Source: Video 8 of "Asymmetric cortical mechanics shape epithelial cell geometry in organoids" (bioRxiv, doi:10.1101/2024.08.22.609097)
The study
The authors grow MDCK II dog kidney epithelial cells in Matrigel as cysts, in which a single layer of cells surrounds a fluid-filled lumen. The apical side of each cell faces the lumen, the basal side faces the outer matrix, and lateral sides face neighbouring cells. They ask how the actin and myosin cortex relates to cell shape, using imaging, drugs and simulations.

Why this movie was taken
It is one of the drug perturbations. Five-day-old cysts expressing actin-GFP (grey, the only channel) received 200 nM latrunculin A, an inhibitor of actin polymerisation; the protocol is 1 hour of drug, then three washes with fresh medium. Live spinning-disk confocal imaging, 63x objective, 37°C; single panel. The clock is hh:mm and runs from 00:00 to 17:00 over 244 frames; scale bar 10 µm. It is not stated whether 00:00 is before drug, in drug or at washout.

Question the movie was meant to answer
What happens to the actin-GFP signal, the cell shapes and the lumen over the filmed period?

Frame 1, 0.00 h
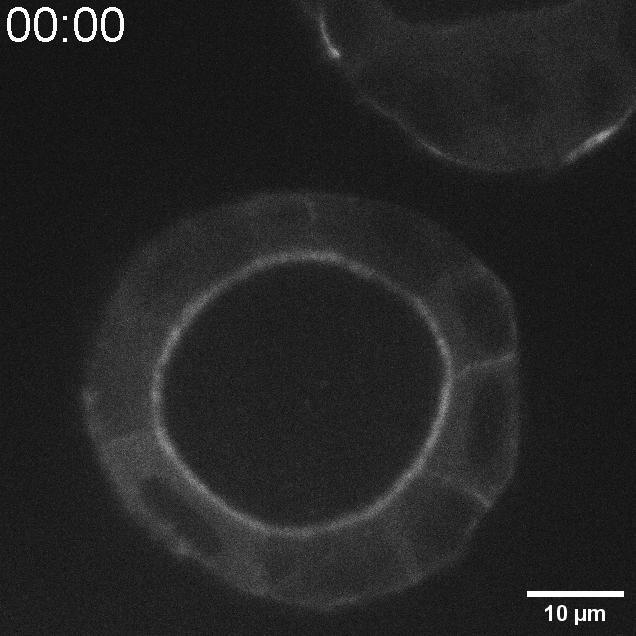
This MDCK cyst is a closed epithelial monolayer around a fluid-filled lumen. Each cell's apical cortex lines the lumen, its lateral cortex meets its neighbours and its basal cortex faces the Matrigel. In MDCK cysts generally, ion and water transport inflates the lumen, tight junctions seal it, and actomyosin tension at the cell surfaces balances the pressure and helps set cell shape. Latrunculin A binds actin monomers and blocks their addition to filaments, so cortices that turn over quickly should thin and slacken; washout lets filaments regrow. The experiment asks which cortex, and which aspect of shape, depends on that supply.

Here the epithelium is intact and polarised. Actin-GFP is richest in a continuous, smooth apical band around a nearly round lumen about 30 µm across, which suggests an inflated cavity under fairly even tension. The cells are only about 7 µm tall, and the few lateral contacts that stand out are much fainter, as is most of the basal cortex. Diffuse cytoplasmic signal, excluded from darker areas that are probably nuclei, likely includes unpolymerised actin. The neighbouring cyst has bright basal patches, so cortical actin varies between cysts. The unbroken apical band could mean no drug yet, early exposure, or a cortex that resists this dose; one frame cannot tell.

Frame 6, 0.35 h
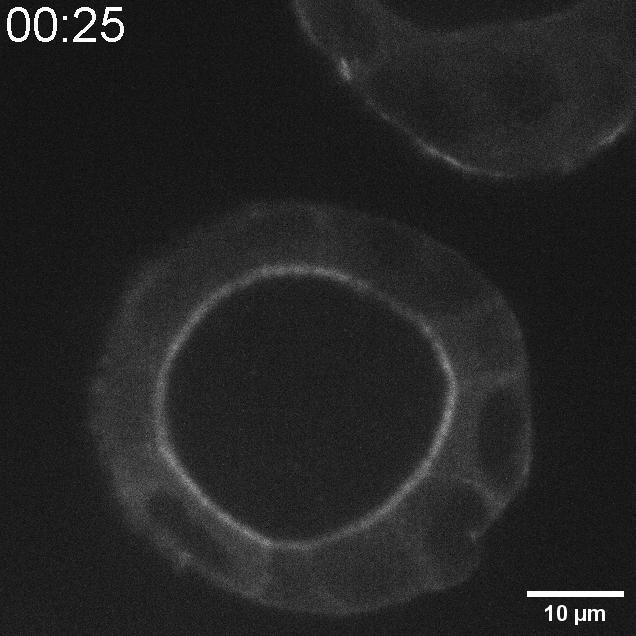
The cyst holds its apical cortex and lumen steady while its weaker lateral and basal cortices remodel. The apical actin-GFP band is still continuous, its signal unchanged within a few per cent, and the lumen still about 30 µm across, so there is no sign of a leak, a failing seal or strong bleaching. The lumen outline has become slightly flatter along one side, which may mean tension now differs a little between cells.

Several straight lateral contacts have faded or blurred. One cell on the lower right rounds up by about 00:15–00:20: its contact with its neighbour arches over it, and the basal outline becomes notched where they meet. That cell's lateral and basal cortex has probably slackened or been remodelled. In the neighbouring cyst, the bright basal patches flare briefly at 00:05 and then dim, so basal actin there turns over within minutes.

Ordinary remodelling, or contacts tilting out of the optical section, would explain all of this. Nothing yet requires a drug effect, because the cortex with the most actin has not lost any measurable amount.

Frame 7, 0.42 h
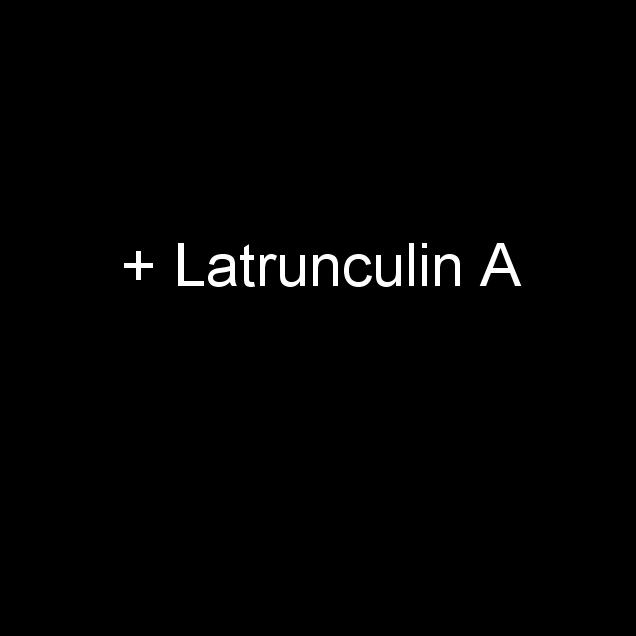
The cyst meets latrunculin A at this point: a title card announcing the drug replaces the image, so no cells are visible and no actin response can be read yet. The card most simply means that the frames up to 00:25 show the untreated cyst, so the fading lateral contacts, the rounder cell and the dimming basal patches next door were ordinary cortical remodelling or shifts in the optical section.

The untreated baseline is therefore a continuous apical actin-GFP band, weaker lateral and basal cortices, and an inflated lumen about 30 µm across. Its sectional area varied by only a few per cent over those 25 min. Later changes must exceed that variation to count as a drug effect. With monomers sequestered, filaments lost through normal turnover should not be replaced, so the next frames test how long the apical band lasts and whether cell shape and lumen depend on it.

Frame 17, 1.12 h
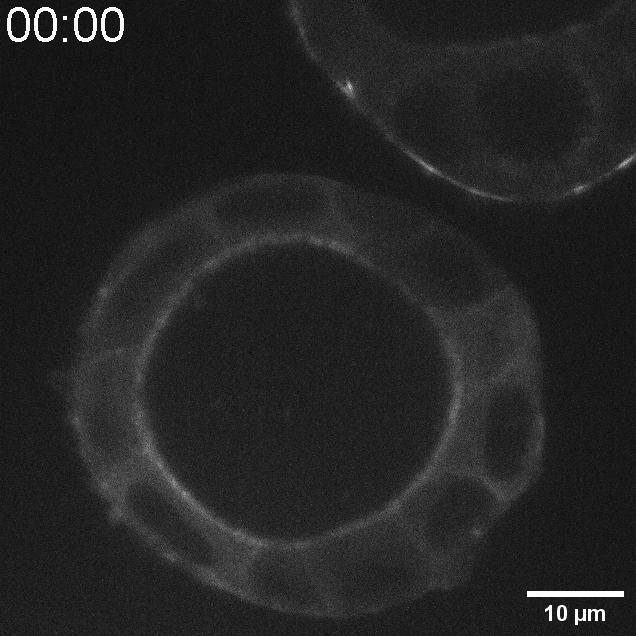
The cyst is already responding in the first image of the latrunculin series, although its monolayer remains closed and polarised. The clock reads 00:00 again after the drug card, so this is probably the first image after drug addition, with an unknown handling gap rather than 1.12 h of exposure.

The apical actin-GFP band still traces the whole lumen without breaks, but its signal is about 30% below the untreated value, and it is thinnest along the upper right. The lumen has widened to about 32 µm, roughly a fifth more sectional area, and the whole cyst is about 7% wider, while the cells stay about 7–8 µm tall. This fits an apical cortex that loses filaments and yields to luminal pressure before it visibly fragments. Two other cysts in the authors' companion latrunculin recording dim and widen at the same step, so a shifted section is an unlikely sole cause. Without a medium-only control, a disturbance from adding medium remains possible.

The rounded lower-right cell keeps its arched contact and basal notch, and the neighbouring cyst keeps bright basal patches. Both features preceded the drug and cannot be credited to it.

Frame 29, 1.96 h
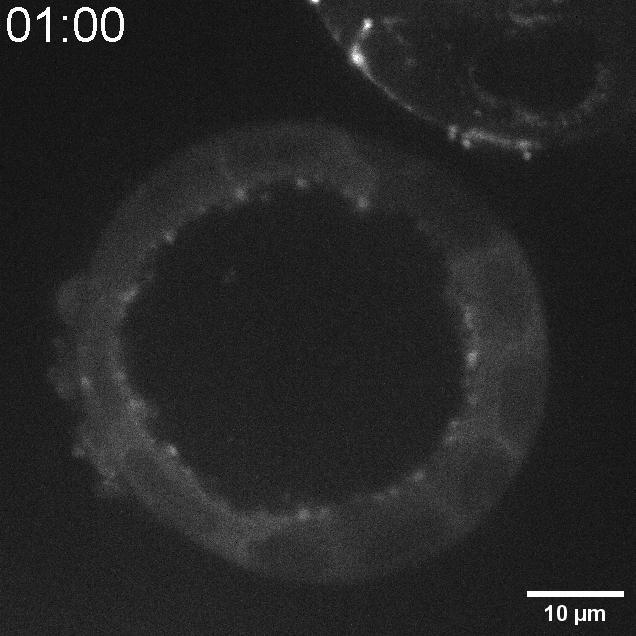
Latrunculin is now dismantling the apical cortex, while the epithelium still holds its lumen. Within 10 min of the clock restart the actin-GFP band turns grainy. By 20–30 min it is beaded, and by 1 h it is mostly separate foci with dim gaps, with apical signal about half the untreated value. Filaments lost by turnover are probably not replaced, while myosin or crosslinkers may gather the remnants into clumps. Fibroblasts and HeLa cells given similar doses also form micron-sized actin nodes, which hold the formin DAAM1 (PMC5070803).

The lumen keeps nearly the same size while the band beads, then from about 00:40 widens from about 32 to 34–36 µm, and its outline becomes scalloped. Slackened apical surfaces therefore seem to give way to pressure unevenly once the band has broken up. The expansion starts before the cyst shifts at 01:00, so a changed optical section can explain only the last part of it. The tissue's sectional area hardly changes, so the cells are stretched thinner around more fluid. With no collapse, the junctional seal probably survives. The basal notch has smoothed out, and bleb-like bulges enlarge on one basal side, suggesting locally weak membrane–cortex attachment. The neighbouring cyst's basal actin also clumps, so the response is shared.

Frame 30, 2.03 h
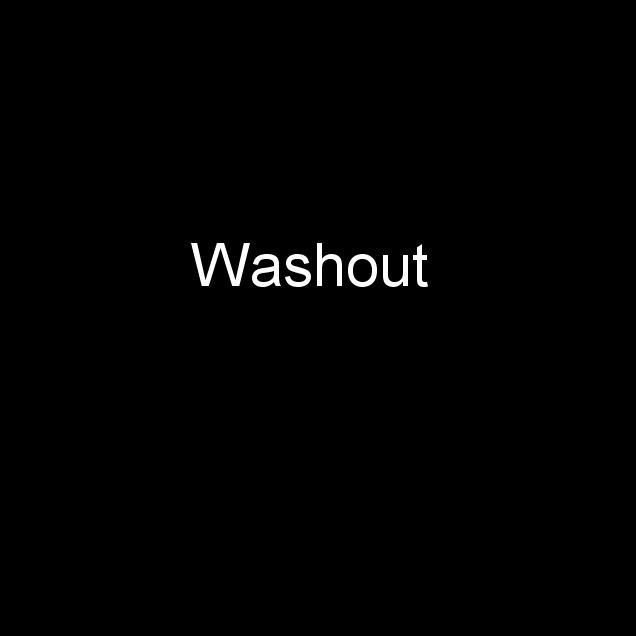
The cyst leaves the drug here: a washout card replaces the image, so no cells are visible and no recovery can be read yet. The drug series ended at 01:00 on its own clock, matching the 1-hour protocol. This supports reading its 00:00 as drug addition or very soon after.

The cyst therefore enters washout with its apical actin-GFP band reduced to scattered foci, its lumen scalloped but open at about 36 µm, and blebs on one basal side. Latrunculin binds actin reversibly, so as it diffuses out of the Matrigel and cells, freed monomers should become available to nucleators such as formins and Arp2/3.

The next frames can test whether the apical band regrows from the surviving foci or along the whole surface, and whether lateral and basal cortices recover with it. If cortical tension returns while the seal holds, the lumen outline should smooth and the blebs retract. Lasting deformation would suggest that an hour of weakened cortex changed the cyst's balance more durably.

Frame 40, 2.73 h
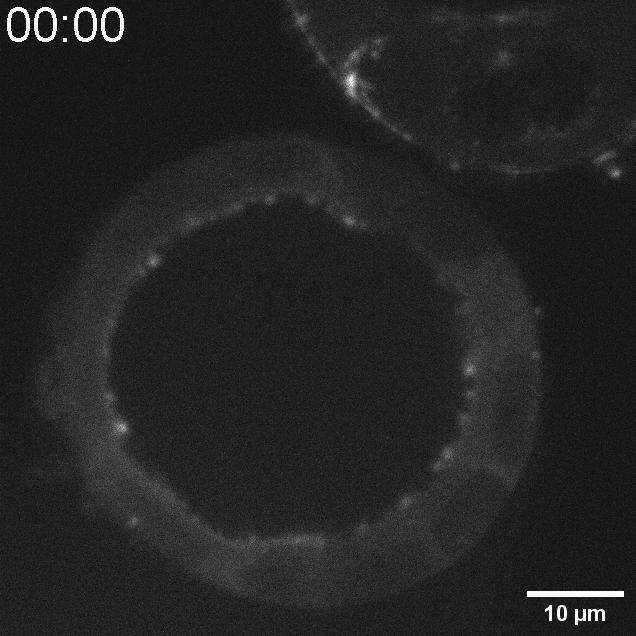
The cyst starts washout with its apical cortex still largely dismantled and its lumen sealed. The clock has restarted at 00:00, so this is probably the first image after the washes, not 0.7 h of recovery. Actin-GFP at the lumen surface remains as separate foci, with only short stretches, such as one along the bottom, forming a thin line. These could be surviving filaments or the earliest regrowth; one frame cannot tell. The diffuse cytoplasmic signal fits a large pool of unpolymerised actin, probably still partly bound by latrunculin.

The lumen is about 36 µm across, as at the end of drug, so neither drug nor washes made it collapse. Its outline is angular, suggesting that apical tension is still uneven between cells. The monolayer is about 5–7 µm tall, the faint basal bulges persist on one side, and the arched lateral contact remains weakly visible. The neighbouring cyst keeps clumped basal actin. This is the reference for recovery.

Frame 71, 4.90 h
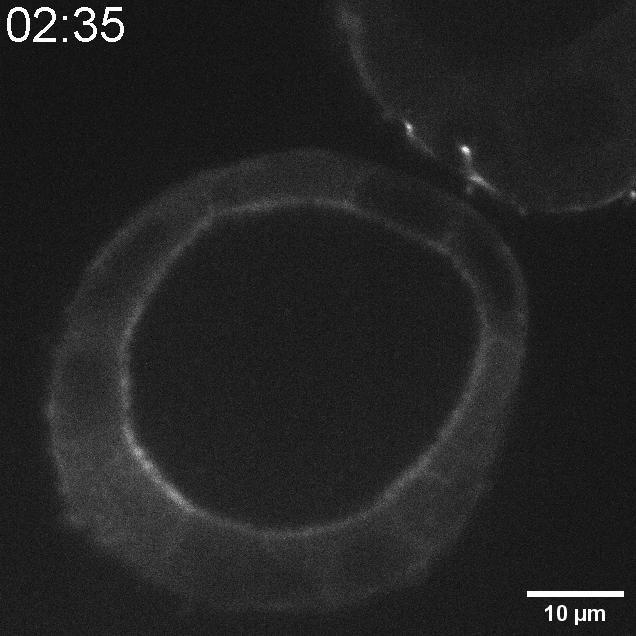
The epithelium rejoins its apical cortex quickly once latrunculin is removed, around a lumen that first swells further and then begins to shrink. The lumen peaks about 00:20 after washout, with roughly three-quarters more sectional area than before drug, while a thin actin-GFP line joins the foci and the scalloped outline rounds. By 00:50 the band is nearly continuous and the foci are blending into it. The lumen has started to shrink by then, which fits returning apical tension. Filling between foci suggests that freed monomers polymerise along much of the surface, though surviving clumps may also seed it; in other cells filaments regrow from such nodes after washout (PMC5070803).

Continuity returns before amount: apical signal is only about two-thirds of the untreated value at 00:50 and stays near that level. The fainter basal cortex regains its untreated contrast with the cytoplasm by about 01:10–01:40, and lateral contacts sharpen, so normal polarity returns.

The lumen becomes oval and gently faceted, about 37 by 34 µm. Cells thin to about 4 µm near the neighbouring cyst and reach nearly 8 µm opposite, perhaps through crowding, uneven tension or a shifted section. The large basal bulges are gone, but small basal bumps persist until about 02:10 and then soften.

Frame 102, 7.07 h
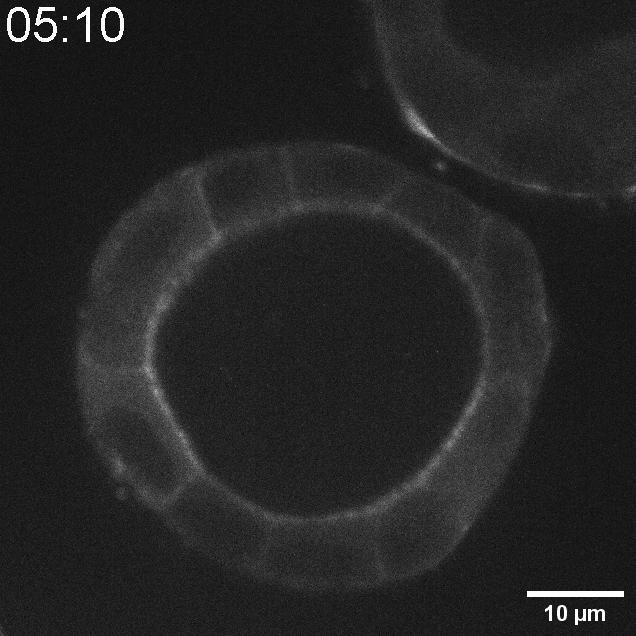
The epithelium has moved from rejoining its apical cortex to evening out its shape. The apical actin-GFP band stays continuous, and the thick stretch at lower left blends into it. Apical signal rises only a little and in step with the diffuse signal, so apical assembly and turnover are probably near balance, with apical enrichment still below the untreated level.

The lumen is near-circular at about 35 µm by 03:25–03:45, then ends about 35 by 32–33 µm, roughly a tenth smaller in sectional area. Cells near the neighbouring cyst, only about 4 µm tall before, are now about 6–7 µm, close to the rest. Restored tension pressing on the lumen while cells regain height would explain both, though a shifted section, suggested by the neighbour's lumen now coming into view, could contribute.

Several lateral contacts now span the monolayer as straight, distinct lines, consistent with taut lateral cortices. The basal cortex stands out from the cytoplasm at least as clearly as before drug, so basal actin is back, but its surface is not yet smooth: at lower left, a bright basal spot and small round bodies just outside it persist from 04:20, perhaps blebs or shed membrane.

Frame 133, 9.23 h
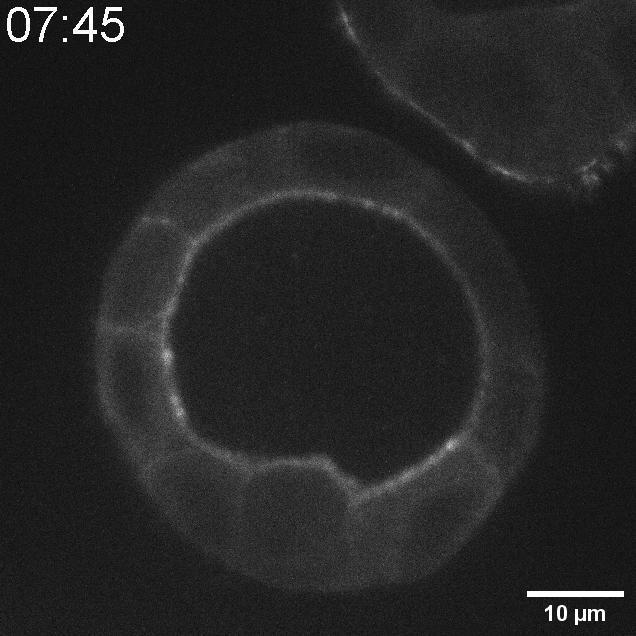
The recovered epithelium divides again, so its cells can once more build a working cytokinetic cortex. At upper left, a cell loses its dark nuclear zone by 05:55, rounds, and domes into the lumen with a rough, diffuse apical surface until 06:30. At 06:35 a new arched contact cuts it to a round cell about 10 µm wide, and the dome flattens by 06:45–06:55. Nuclear envelope breakdown would even out the actin-GFP, and the sudden halving fits cytokinesis, with the sister partly outside the section.

A cell at the bottom repeats the sequence: it is evenly filled by about 06:55, swells to about 15 µm wide and domes inward, then between 07:30 and 07:35 abruptly becomes a round cell about 11 µm wide beside a sharp apical notch, most simply a cleavage site. In both, about 40 min separate nuclear loss from the split. In MDCK cells generally, actomyosin contraction and internal pressure drive this rounding (PMC4696517).

Elsewhere the lumen is about 33 by 31 µm and cells are mostly 6–7 µm tall, so height recovery has probably continued. Basal bodies at lower left are most prominent around 07:00–07:05 and fade by about 07:45. Apical actin on the left gains brighter foci.

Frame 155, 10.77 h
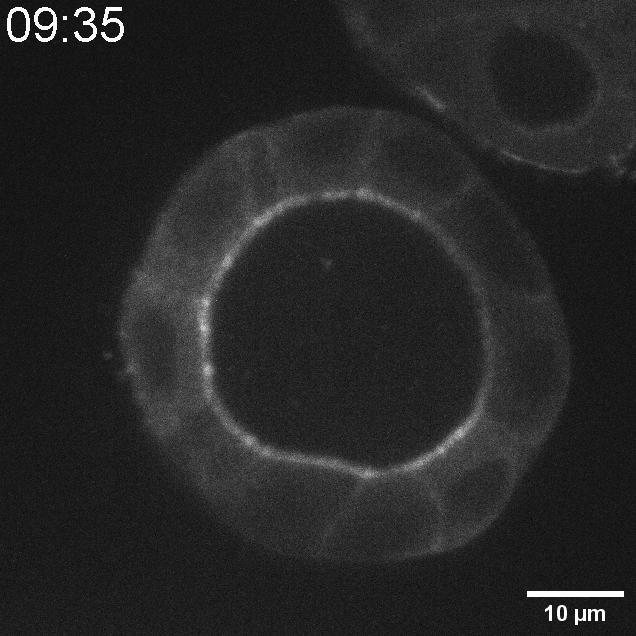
The epithelium is now thickening inward at the lumen's expense. The lumen narrows from about 33 by 31 µm to 29 µm across, close to its untreated size, while the cyst's outer width falls by only about 1 µm. Cells are now about 8–9 µm tall, above the original 7 µm, so the tissue has not simply retraced its starting shape. Apical tension, lateral elongation or fluid loss could contribute. Between 09:05 and 09:10 several lateral contacts appear or vanish together, so the section shifts or the cyst rotates, but the lumen changes by only a few per cent across that step; most of its narrowing is gradual and unlikely to be a section effect alone.

The bottom cell's dome flattens from 08:05 and is nearly gone by 08:40. The apical notch beside it stays as a bright spot, and by 09:00 an oblique lateral contact runs from it toward the base. The cleavage site has thus probably become the contact between two daughters, which settle back into the monolayer.

Apical actin-GFP stays continuous and beaded on the left, and its enrichment over the cytoplasm is now close to the untreated level. Small basal bodies are again distinct on that side from 08:40, so basal membrane there is still not smooth.

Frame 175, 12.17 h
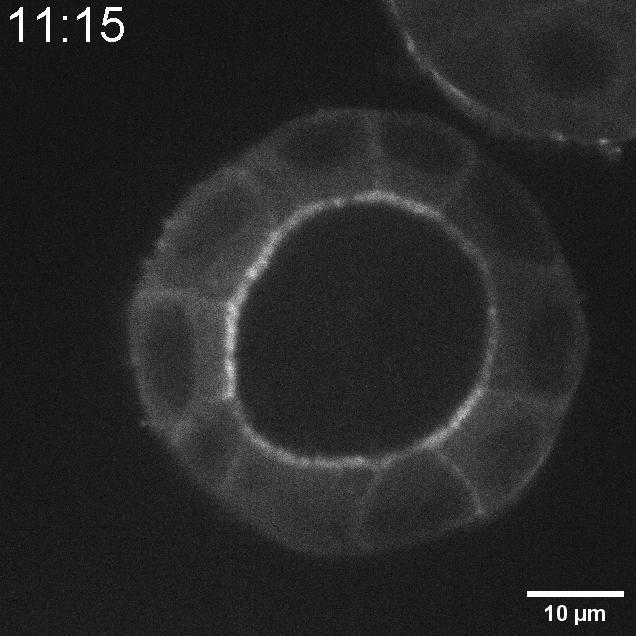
The recovered epithelium keeps thickening inward, and its lumen falls below its untreated size. The lumen narrows gradually from about 29 to 27–28 µm, roughly a tenth less in sectional area, within a cyst still about 47 µm wide. Cells are now about 9–11 µm tall. Apical tension squeezing the cavity, lateral elongation or fluid loss could each contribute. The neighbouring cyst's lumen blurs, so a changing section may too, though the unchanged outer width makes that a weak sole explanation.

The apical cortex now holds at least as much actin-GFP relative to the cytoplasm as before drug, so its amount has recovered many hours after its continuity. Diffuse signal has also risen, here and in the neighbouring cyst, so the greater absolute brightness is not specific to the apical cortex.

The last indentation at the bottom smooths by 10:25. The cell beneath has two arched lateral contacts converging apically, giving it a broad base and narrow apex; its apex may be constricted, or the cut oblique. On the left, from about 10:40, one cell's actin-rich apex is a straight facet ending at its two lateral contacts, consistent with locally higher tension. Basal bumps persist nearby, so smoothing remains mainly apical.

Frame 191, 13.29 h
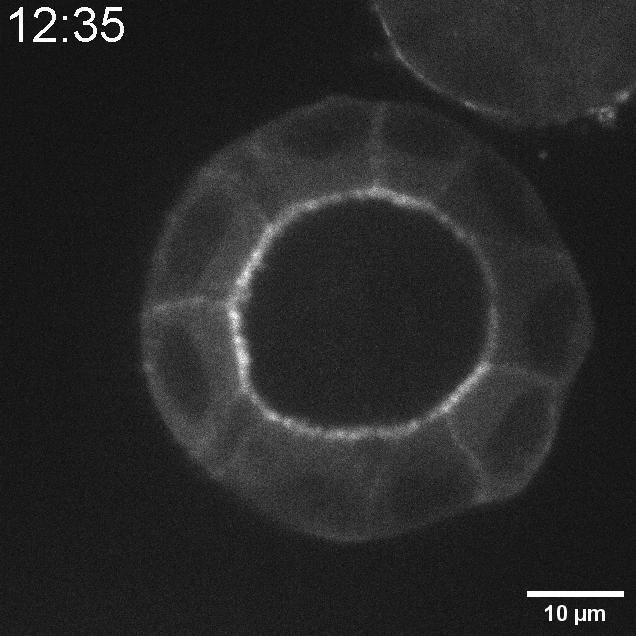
The epithelium continues thickening into its lumen, now unevenly. The lumen shortens from about 28 to 25 µm along one axis, mostly after 11:55, but stays near 27 µm across the other, losing roughly a tenth of its sectional area. The cyst remains about 46–47 µm wide, so the gain is mainly in cell height, now over 11 µm at the bottom. Tissue tension and fluid loss remain possible causes. The neighbour's abrupt loss of a visible nucleus by 11:30 shows its section changed too.

The lower-right cell's basal surface bulges from 11:30, and by 12:35 shallow notches mark where its lateral contacts reach the base. With its straight apical facet and a distinct contact above, this suggests taut apical and lateral cortices around a more yielding base. At left, the contact above the faceted cell also sharpens.

The bottom cell's converging contacts fade abruptly by 11:30 and no longer converge at 12:35, so an oblique cut now seems likelier than the apical constriction suggested at 12.17 h.

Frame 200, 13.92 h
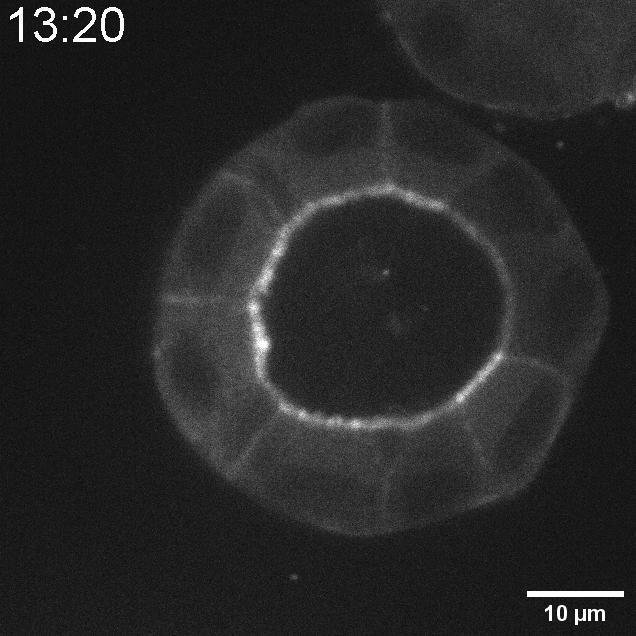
The epithelium's inward thickening slows to near the limit of measurement, while its cells become more clearly faceted. The lumen is about 26 by 24.5 µm and the cyst still about 47 µm wide, so pressure and tissue tension are nearly balanced at this smaller cavity.

Apical actin-GFP now forms straighter stretches that bend where lateral contacts arrive, and the lower-left contact sharpens by 13:05. This suggests that each cell holds its apex taut between its junctions. At lower right, the basal bulge and notches mostly smooth out after 13:05, so that base was deformed only briefly; returning basal tension or a shifted section could explain it. The neighbouring cyst's fading basal edge shows that its own section is changing.

On the left facet, one apical focus brightens by 13:15, perhaps clustered microvilli or a small protrusion. Faint patches and specks appear inside the lumen around the same time, probably shed membrane or debris drifting into view. The apical band remains unbroken, with no sign of damage.

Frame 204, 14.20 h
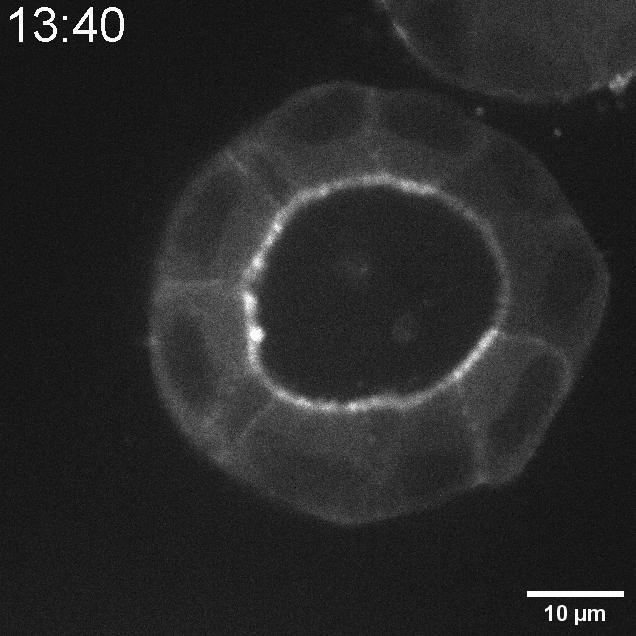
The epithelium holds its lumen near a steady size while individual cells keep adjusting. The cavity is about 27 by 24 µm, barely different in area and slightly more oval, and the cyst remains about 47 µm wide, so pressure and tissue tension still nearly balance.

The lower-right cell's base is pulled in again beside its lower lateral contact: a notch appears by 13:25 and remains at 13:40. I was therefore premature at 13.92 h in calling that deformation brief. A taut lateral contact pulling on a softer basal cortex would explain the notch, though a tilted section could expose it. The contact between the two bottom cells fades into diffuse signal over the same period, so the section is probably shifting there.

On the left facet, the actin-rich focus becomes rounder and protrudes slightly into the lumen, consistent with a small actin-filled protrusion or a microvillar cluster. The luminal patches vanish at 13:25 and return by 13:35–13:40, the upper one at nearly the same place, so it may be a structure entering and leaving the section rather than freely drifting material.

